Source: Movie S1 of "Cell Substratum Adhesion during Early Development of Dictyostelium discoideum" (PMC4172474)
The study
The authors measure how strongly Dictyostelium amoebae stick to a surface, in wild-type and mutant cells at different times of development, using a microfluidic flow device and single-cell force spectroscopy with an atomic force microscope (AFM).

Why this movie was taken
It illustrates the single-cell force assay. A tipless cantilever coated with adhesive protein (Cell-Tak) is lowered onto a cell, lifts it, then presses it on clean glass and pulls it off; in the standard protocol contact lasts 30 s at 500 pN, the pulling speed is 2.5 µm/s and the cycle repeats every 60 s. Single grey panel, transmitted light, no fluorescent marker visible. The large dark blurred shape at left is probably the out-of-focus cantilever, but nothing labels it. Strain, developmental time, which part of the procedure is filmed, frame interval and scale are not stated.

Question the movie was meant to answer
What do the cell's shape and position do during the assay?

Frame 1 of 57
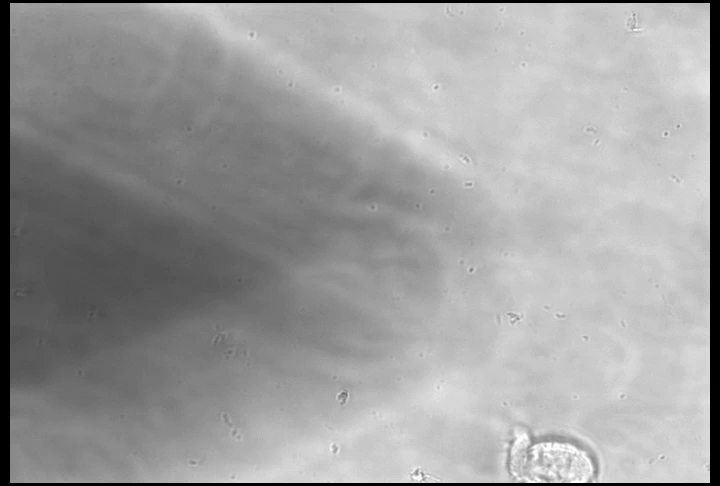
Dictyostelium amoebae grip a surface without the focal adhesions of many animal cells. Earlier work implicates membrane proteins such as SadA and SibA, with talin linking the membrane to cortical actin. This hold must be firm enough for traction yet easily released, and it can be retuned once starvation starts development. The assay asks how much force breaks it. A Cell-Tak-coated cantilever captures one amoeba from above and presses its free underside onto clean glass, so that cortex and membrane can form new contacts, then pulls until they fail.

At this moment no cell can be seen being pressed or pulled. One amoeba, cut off by the field edge, is in sharp focus along with the small particles around it, so it is probably resting on the glass. Its interior is packed with granules, presumably vesicles and other organelles, and a small lobe juts from one side. The lobe could be a pseudopod pushed out by actin or a bleb; one frame cannot decide. The broad blurred wedge, probably the cantilever, lies well above the focal plane and away from this amoeba. No cell is resolvable on it, so whether one has already been captured, and whether the visible amoeba is the test cell, remains open.

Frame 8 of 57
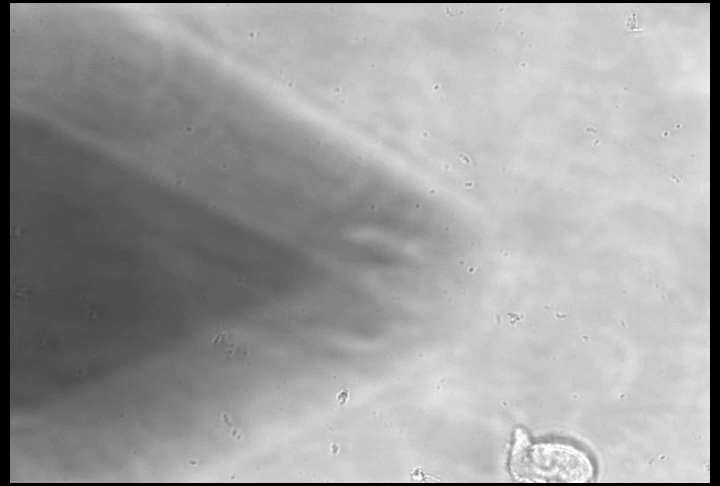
The amoeba is still holding its place on the glass and remodelling its edge, untouched by the assay. Its body outline stays put, while the side lobe narrows from a blunt knob to a tapered point and the granules inside shift, so cytoplasm is moving although the cell is not travelling. The lobe persists in every frame and sharpens instead of rounding up, which slightly favours an actin-supported pseudopod over a bleb, but with no known frame interval its lifetime cannot settle the matter.

The larger change is mechanical: the probable cantilever shifts, and its edges and the bands near its end become crisper, most clearly between frames 6 and 7. It is probably being lowered toward the focal plane. Those bands could belong to the lever or to something attached beneath it; they show no cell outline. The amoeba and nearby particles are not displaced, so no contact or pulling is visible yet.

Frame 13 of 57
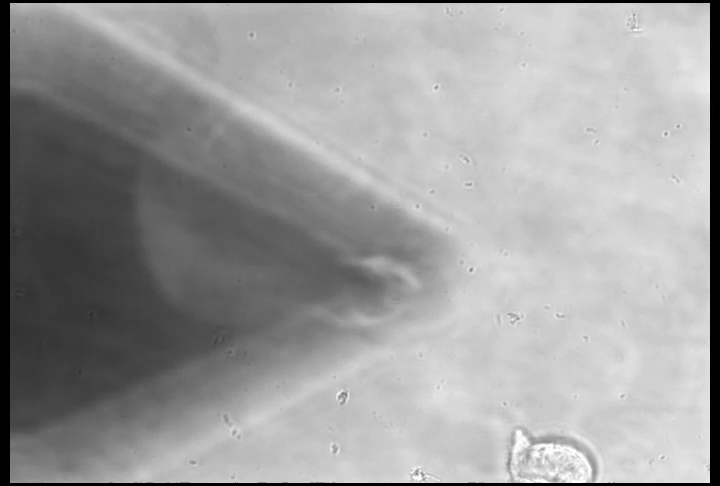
The amoeba keeps its hold on the glass while its cytoplasm rearranges. A curved boundary inside the body at frames 8 and 9 has gone by frame 10, leaving a more evenly granular interior. That boundary could have been a vesicle edge, a membrane fold or organelles drifting through focus. The side lobe is still there and still narrow, so the cell is neither rounding up nor using it to crawl. The far end of the body has drawn in very slightly since frame 1, which does not amount to travel, and its anchorage shows no sign of responding to the lever.

The probable cantilever continues its approach as its edges sharpen and the bands at its end draw together. New images appear only at frames 10 and 13, each held for three frames, so the stepwise look is playback and the descent itself may be smooth. The bands now form a curved patch, which could be lever structure or a blurred attached cell. The large arc that appears and then fades across the lever is over twice the amoeba's width, so it is probably optical, not a captured cell. No contact is visible yet.

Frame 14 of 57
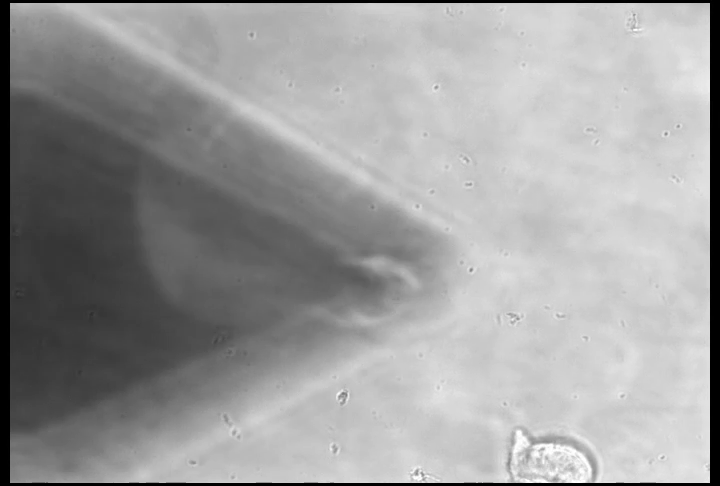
This frame adds no new observation of the amoeba or the probable cantilever, because it repeats the image at frame 13. The cell's outline, narrow side lobe and granule pattern, and the curved patch near the lever's end, are all identical. The stillness therefore shows neither a pause in the lever's descent nor a quiet cortex, and nothing shows the amoeba being pressed, dragged or peeled from the glass.

Each image so far is held for three frames, so motion can be judged only from one triplet to the next. Dictyostelium pseudopods generally change over seconds to tens of seconds, and the real interval between images is not stated. The unchanged lobe thus adds no evidence for a pseudopod over a bleb, and whether a captured cell lies beneath the lever remains open.

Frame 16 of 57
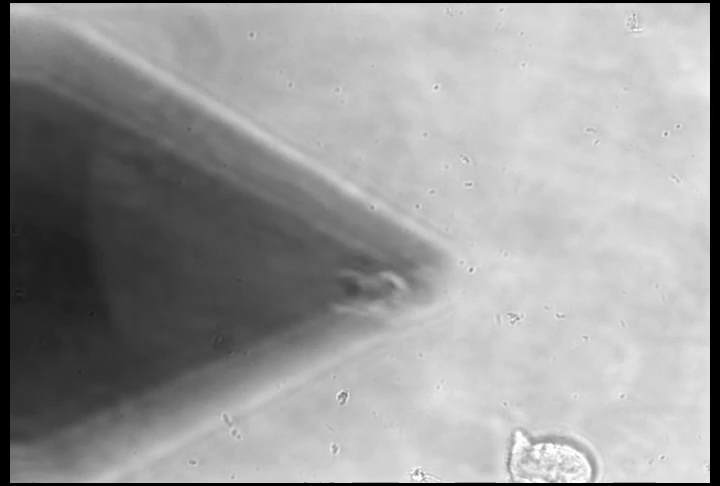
The neighbouring amoeba keeps its grip and general shape while the probable cantilever comes closer to the glass. Frames 14 and 15 only repeat the image at frame 13, so frame 16 is the next real view. By then the lever's edges are sharper, its blurred margins have narrowed, and the patch near its end has contracted into a compact, folded-looking structure. This patch is now nearly as wide as the visible amoeba, which modestly strengthens the idea that a captured cell hangs beneath the lever. A closed cell margin and granules still cannot be made out, so lever structure or debris remains possible.

If it is a cell, Cell-Tak would be holding its upper surface while its free underside, probably still above the glass, has yet to form the contacts the assay will break. The patch's shrinkage is better explained by reduced defocus than by cell contraction, because the lever's edges sharpen with it. The amoeba on the glass keeps its side lobe and is not displaced, so it shows no response to the approach.

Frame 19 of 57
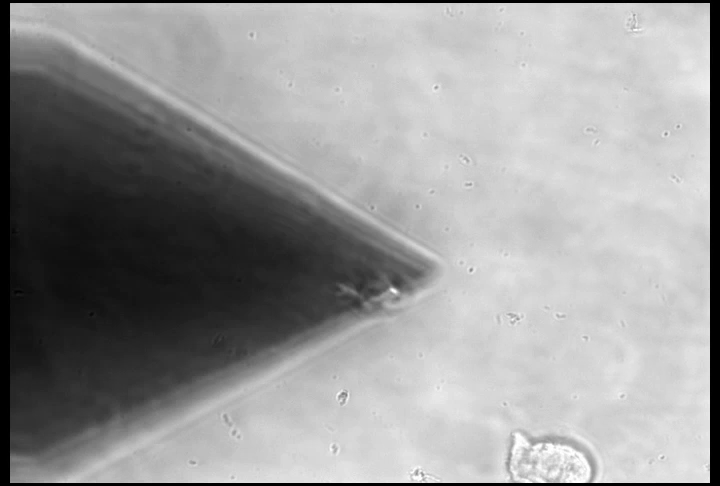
The probable cantilever sinks closer still toward the glass, most likely bringing a captured amoeba down with it. Frame 19 is the next new image after frame 16 and shows the largest gain in focus of the approach. The lever's margins are now narrow and crisp, yet the particles on the glass, including those beneath it, have not moved, so there is no sign that anything has been pressed onto the surface.

Near the lever's end, the patch has resolved into a branched structure with one bright spot. Better focus has not brought out a smooth margin or granular body, so adhesive residue or debris cannot be excluded from this view alone. A cell still above focus can look this distorted, because its rounded body concentrates light into folds and spots. The companion epifluorescence movie of the same field favours that reading: it shows a fluorescent cell at this position near the lever's end.

The neighbouring amoeba stays anchored and unloaded, but its side lobe has begun to change: it is about a fifth shorter than at frame 13 and its tip leans outward. This is probably the start of retraction.

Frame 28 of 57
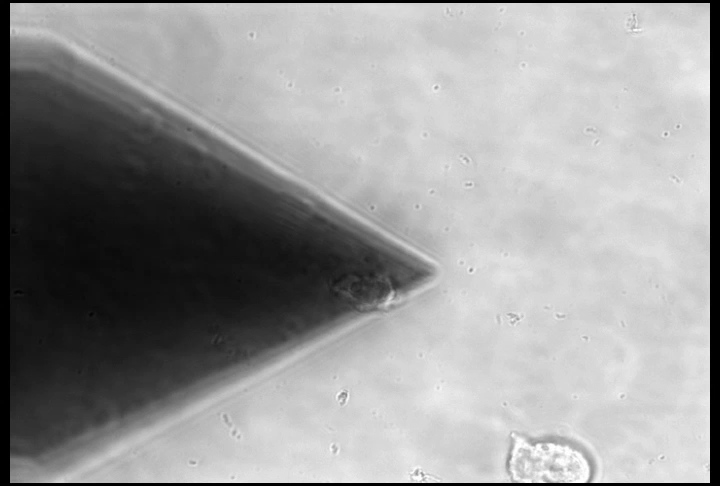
A captured amoeba has probably now come down to, or very near, the glass beneath the cantilever. At frame 22 the branched patch gives way to a closed, irregular margin around a textured interior, somewhat smaller than the free amoeba. A cell held by Cell-Tak is the best reading, and the companion side-view movie of this assay shows the same arrangement: a single cell hangs under the lever's end, meets the glass and is squeezed against it.

The cell's margin comes into focus alongside particles on the glass, as expected if it hangs just below the lever. This fits the start of contact, when membrane and cortex could begin building adhesions, but neither touch nor load can be seen directly from above. From frame 22 to 28 the lever does not move. A small ring inside the cell, about a seventh of its length across, stands out clearly at frames 25 and 28. It may be a vacuole, but it could also be a membrane fold; the coarser look at frame 22 is partly video compression.

The free amoeba stays anchored while its lobe narrows to a finer, outward-leaning point. A small dark pocket, possibly a vesicle or a fold, becomes distinct just inside the margin beside the lobe by frame 25.

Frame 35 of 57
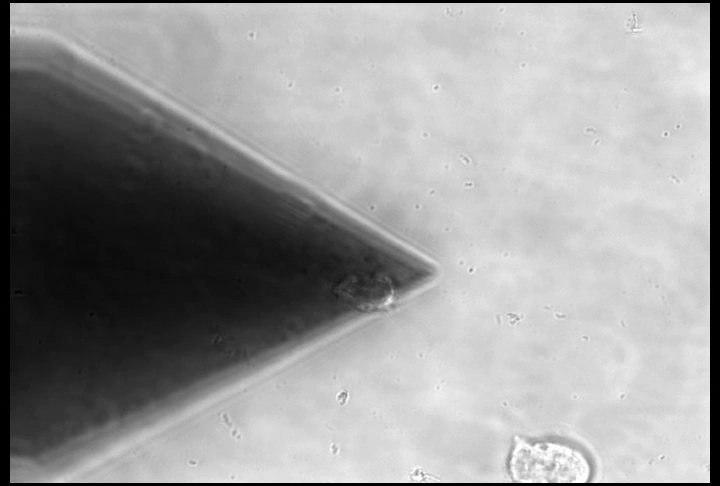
The probable captured amoeba is being held in place, consistent with the contact dwell in which its underside could build adhesions to the glass. The lever stays still and in the same focus, so changes inside the cell are hard to blame on lever movement. Its interior ring, clear at frame 28, fades at frame 31 and can no longer be made out by frame 34, while the bright patch at its edge thins. If the ring is a vacuole, it may have emptied or moved out of focus: Dictyostelium contractile vacuoles repeatedly fill and discharge at the plasma membrane (PMC7262877). A fold smoothing out would look the same, and nothing here ties the loss to load. The cell's footprint does not visibly widen, so there is no evidence of spreading. From above, molecular bonds forming beneath it would be invisible, and neither contact nor load is confirmed.

The free amoeba stays anchored, but its side lobe shortens and its fine tip blunts, continuing the loss that began before contact, while granules shift inside. This is partial retraction without travel. Either a pseudopod losing actin support or a shrinking bleb could explain it.

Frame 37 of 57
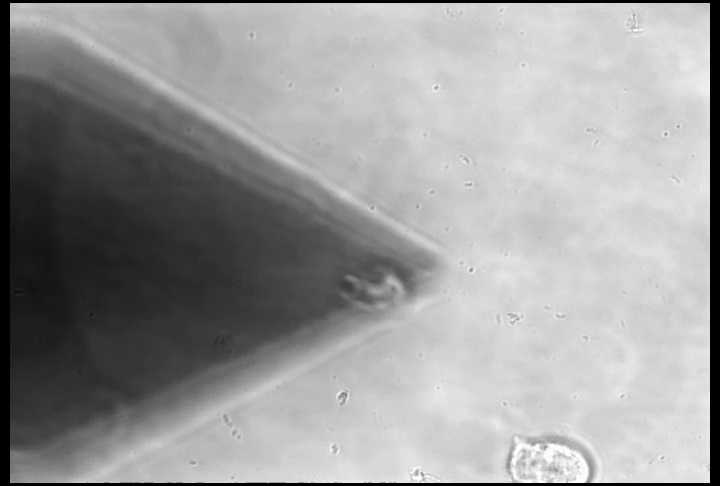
The probable captured amoeba is now being pulled up off the glass, and it appears to leave with the lever. In the new image at frame 37 the lever's edges have blurred and the cell's closed margin has given way to a folded, defocused figure, while particles on the glass stay sharp, so the lever and cell rose and the focus did not move. The cell shifts only slightly, along with the lever's tip, and no cell body or fragment is visible where it had rested.

Its Cell-Tak bond therefore probably outlasted most or all of its hold on the glass, as the assay requires; the companion side-view movie shows a cell leaving the glass with the lever in just this way. Complete separation is not shown here: thin membrane tethers, known from other cell-pulling experiments including another amoeba (PMC5417443), could still link it to the surface unseen, and weak or absent contact would look the same. The return of the folded look from frame 16 supports reading those earlier shapes as this cell out of focus.

The free amoeba stays anchored, its lobe at most slightly shorter.

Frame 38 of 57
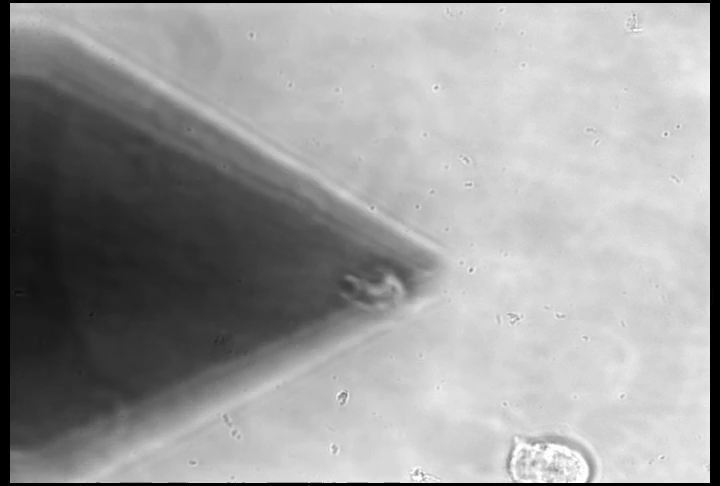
The captured amoeba, if that is what the folded figure is, is seen no further along here: this frame repeats the image at frame 37. The cell, the raised cantilever and the granules of the free amoeba are all unchanged together, as a repeated image requires. The frame therefore shows neither a pause in the lift nor a test of the Cell-Tak bond.

At frame 37 the cell was above the glass and still near the lever's end, and that remains the latest information. Whether it is free of the glass is open, because a thin membrane tether could persist without visibly moving the cell or the lever. For the free amoeba, the repeat says nothing more about its lobe or motility.

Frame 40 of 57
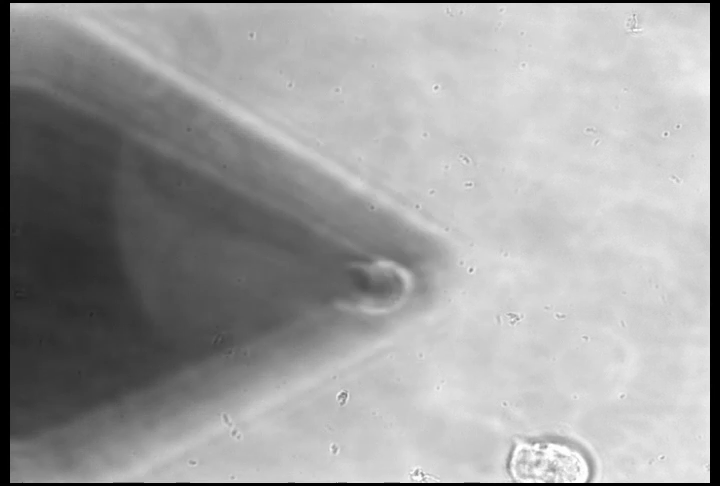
The captured amoeba is probably being carried farther from the glass, still fixed to the cantilever by Cell-Tak. In the next new image, frame 40, the lever's blurred margins have widened and the folded figure has opened into a smooth, incomplete ring that keeps its place near the lever's end. Particles on the glass remain sharp, so the lever rose and the focus did not drop. The curved patch and the broad arc seen during the approach have both returned, which supports reading the ring as the same cell more out of focus. Real rounding, as its cortex recoils from lost contacts, could contribute but cannot be separated from defocus.

The cell's added height without sideways slip makes a broad remaining attachment to the glass less likely. A thin membrane tether could still stretch unseen, and the rupture force cannot be read from this view.

The free amoeba stays anchored, but its side lobe loses most of what remained between frames 37 and 40 and is now only a low stub. This retraction began before the pull, so nothing links it to the lift.

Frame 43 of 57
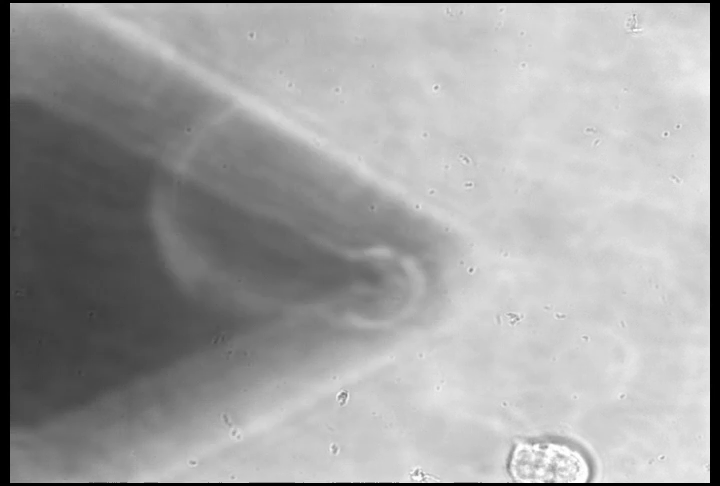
The captured amoeba, still probably held by Cell-Tak, is carried farther from the glass. In the next new image, frame 43, its ring has become wider, fainter and partly doubled, while the lever's margins have softened and the particles on the glass stay sharp. The cell is unlikely to have swollen, because ring and lever blur together. Growth of the ring with height also makes defocus, not cortical recoil, the likelier source of the rounding at frame 40.

The cell stays near the lever's end, and no cell-sized fragment is in focus on the glass below. The added height makes a broad remaining contact less plausible. Thin membrane tethers can stretch for many micrometres in other cell-pulling experiments, so complete separation is still unproven. The broad arc has brightened again as the lever retraces its approach, in keeping with an optical origin.

The free amoeba keeps its grip with only a stub of its lobe left. Its far end has also drawn in a little since the movie began, so the whole outline is becoming smoother and slightly narrower without travelling.

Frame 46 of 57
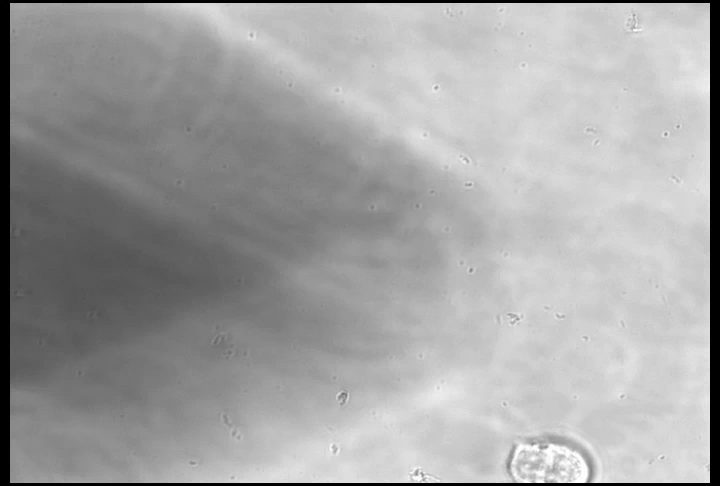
The cantilever has probably been raised much farther from the glass, most likely still carrying the captured amoeba, although the cell itself can no longer be followed. In the new image at frame 46 the lever's outline dissolves into a broad haze and the ring at its end disappears, while particles on the glass stay sharp. This is the largest step of the withdrawal: within one image interval the blur goes from about that at frame 10 to at least that at frame 1. The lever either sped up or the recording skipped time here.

The cell's loss from view is best explained by extreme defocus, because the lever's edges fade with it. Detachment from the Cell-Tak cannot be excluded, but no cell has come to rest on the glass in view. The greater height makes any broad attachment to the glass very unlikely; a long, thin membrane tether would be invisible here, so when the last link broke remains unknown.

The free amoeba's granules rearrange, its lobe is now barely a corner, and the dark pocket at its margin deepens. It stays in place, so its own adhesion appears undisturbed by the withdrawal.

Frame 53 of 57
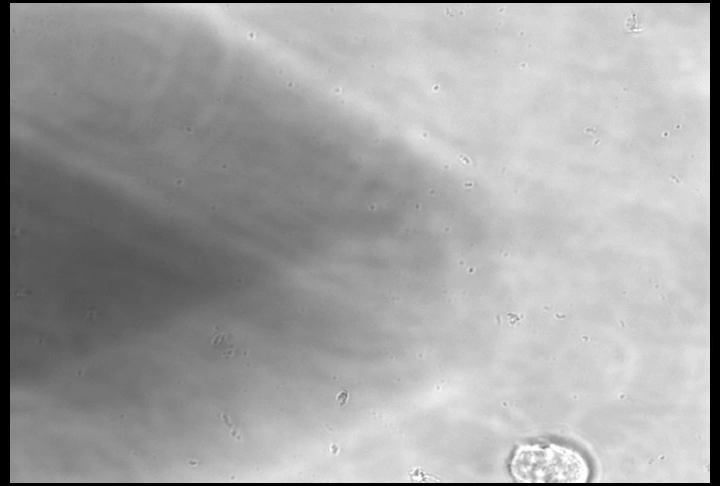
The cantilever stays parked well above the glass, and the captured amoeba is probably still on it, held by Cell-Tak and free of pressing force. The lever's haze keeps the same shape and softness from frame 46 to 53, three separate images, so the withdrawal has stopped. This could be the rest before another contact cycle, when cortex and membrane might recover from the pull, or the end of the measurement. No cell has settled onto the glass in view. Because a released amoeba should sink, this modestly supports retention, as does the companion side-view movie, in which the cell remains on the lever after withdrawal. With no known frame interval here, it could still be falling or have left the field.

The free amoeba finishes absorbing its side lobe: by frame 49 the corner is smooth. A seam dividing its granules at frame 46 gives way to a more even interior, and the dark pocket has reached the margin as a notch, with a faint out-of-focus bulge beyond it. This could be a new protrusion or cup rising above the focal plane, or a vesicle opening at the surface. The cell does not travel, so its hold on the glass persists while its cortex remodels.

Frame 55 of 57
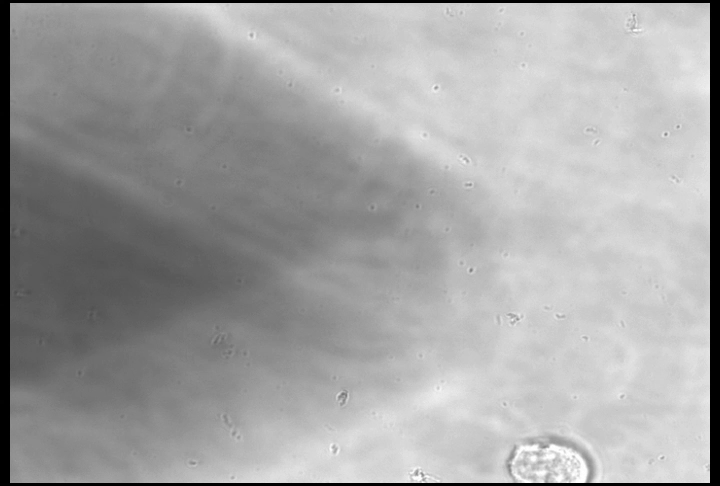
The assay remains at rest: the cantilever does not move from its raised position, so the captured amoeba, if Cell-Tak still holds it, is not being pressed onto the glass or pulled farther away. The lever's haze is unchanged and no cell has come down onto the glass in view. That adds only a little to the case for retention, because just one new image separates this from the last view.

The free amoeba now has a smooth, rounded corner where its side lobe was, and the notch in its margin persists with the faint bulge beyond it. Its outline is about a tenth narrower than at frame 1, mostly because the end opposite the lost lobe has drawn in; cortical contraction, a change in cell height or a shift of contact could each produce that. The granules beneath its margin rearrange, probably as vesicles and other organelles are carried about in the cytoplasm. The cell neither spreads nor travels. Its steady position shows that it is still attached, but not how strongly, since nothing is testing that bond.

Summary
The assay uses two competing bonds: Cell-Tak holds an amoeba's upper surface to a cantilever, while its free underside can bind glass through membrane adhesion proteins backed by cortical actin. The movie probably shows one contact cycle. At frame 1 the lever was high and no cell was in focus beneath it, so the amoeba had probably been captured already. The lever was descending by frame 4 and reached its lowest position at frame 22, bringing a cell-like body into focus. It held still through frame 36, then rose from frame 37. By frame 46 it had at least its starting blur and stayed there.

Each image is held for three frames, so the file contains 19 separate views and the dwell spans five. Its duration is uncertain. A standard 30 s contact would mean roughly 6 s per view. In the companion side-view movie the lever moves about 4.7 µm per view, or about 2 s at the standard 2.5 µm/s; at that rate five views would last nearer 10 s. Both figures assume standard settings. A neighbouring amoeba stayed anchored but lost its side lobe and narrowed slightly.

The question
The movie answers this partly. The probable test cell keeps its place near the lever's end, descends with it, rests at or near the glass (frames 22–36) and leaves with it from frame 37, with no cell body left behind at frame 43 or 55. The companion movies support this reading: epifluorescence of the same field shows a cell at this spot, and the side view shows one being squeezed on the glass and lifted away still attached to the lever. During contact the cell shows a closed, irregular margin and internal rearrangement, but no visible spreading (frames 28–35). The folds and rings at frames 16 and 43 mainly reflect defocus, so its shape during pulling is not measured. The top view cannot show stretching, tethers, actual touch, force or the moment of rupture. Retention after frame 46 is inferred.

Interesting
1. The free amoeba's side lobe sharpens, begins to shorten by frame 19, falls to a stub by frame 40 and is gone by frame 49. Loss starts before the lever reaches its lowest position, which argues against the pull as its cause. It could be a retracting pseudopod or bleb. I am confident of the loss, not the cause. Imaging labelled F-actin and membrane, with and without latrunculin, would separate them.

2. That amoeba does not travel, yet its outline narrows by about a tenth and a dark pocket becomes a notch in its margin by frame 49, with a faint bulge beyond it. The bulge could be a new protrusion; the companion epifluorescence movie shows thin, bright projections on this cell. I am confident of the narrowing and notch, but unsure what they are. Timed interference reflection microscopy would show whether its contact area shrinks too.

3. The probable captured cell's internal ring is clear at frames 25–28, fades at 31 and is gone by 34 while the lever is still. It might be a contractile vacuole emptying, another organelle leaving focus or a membrane fold. I am confident that it fades, not of its identity. A vacuole marker, such as dajumin-GFP, imaged from below during force recording would show whether discharge is related to load.

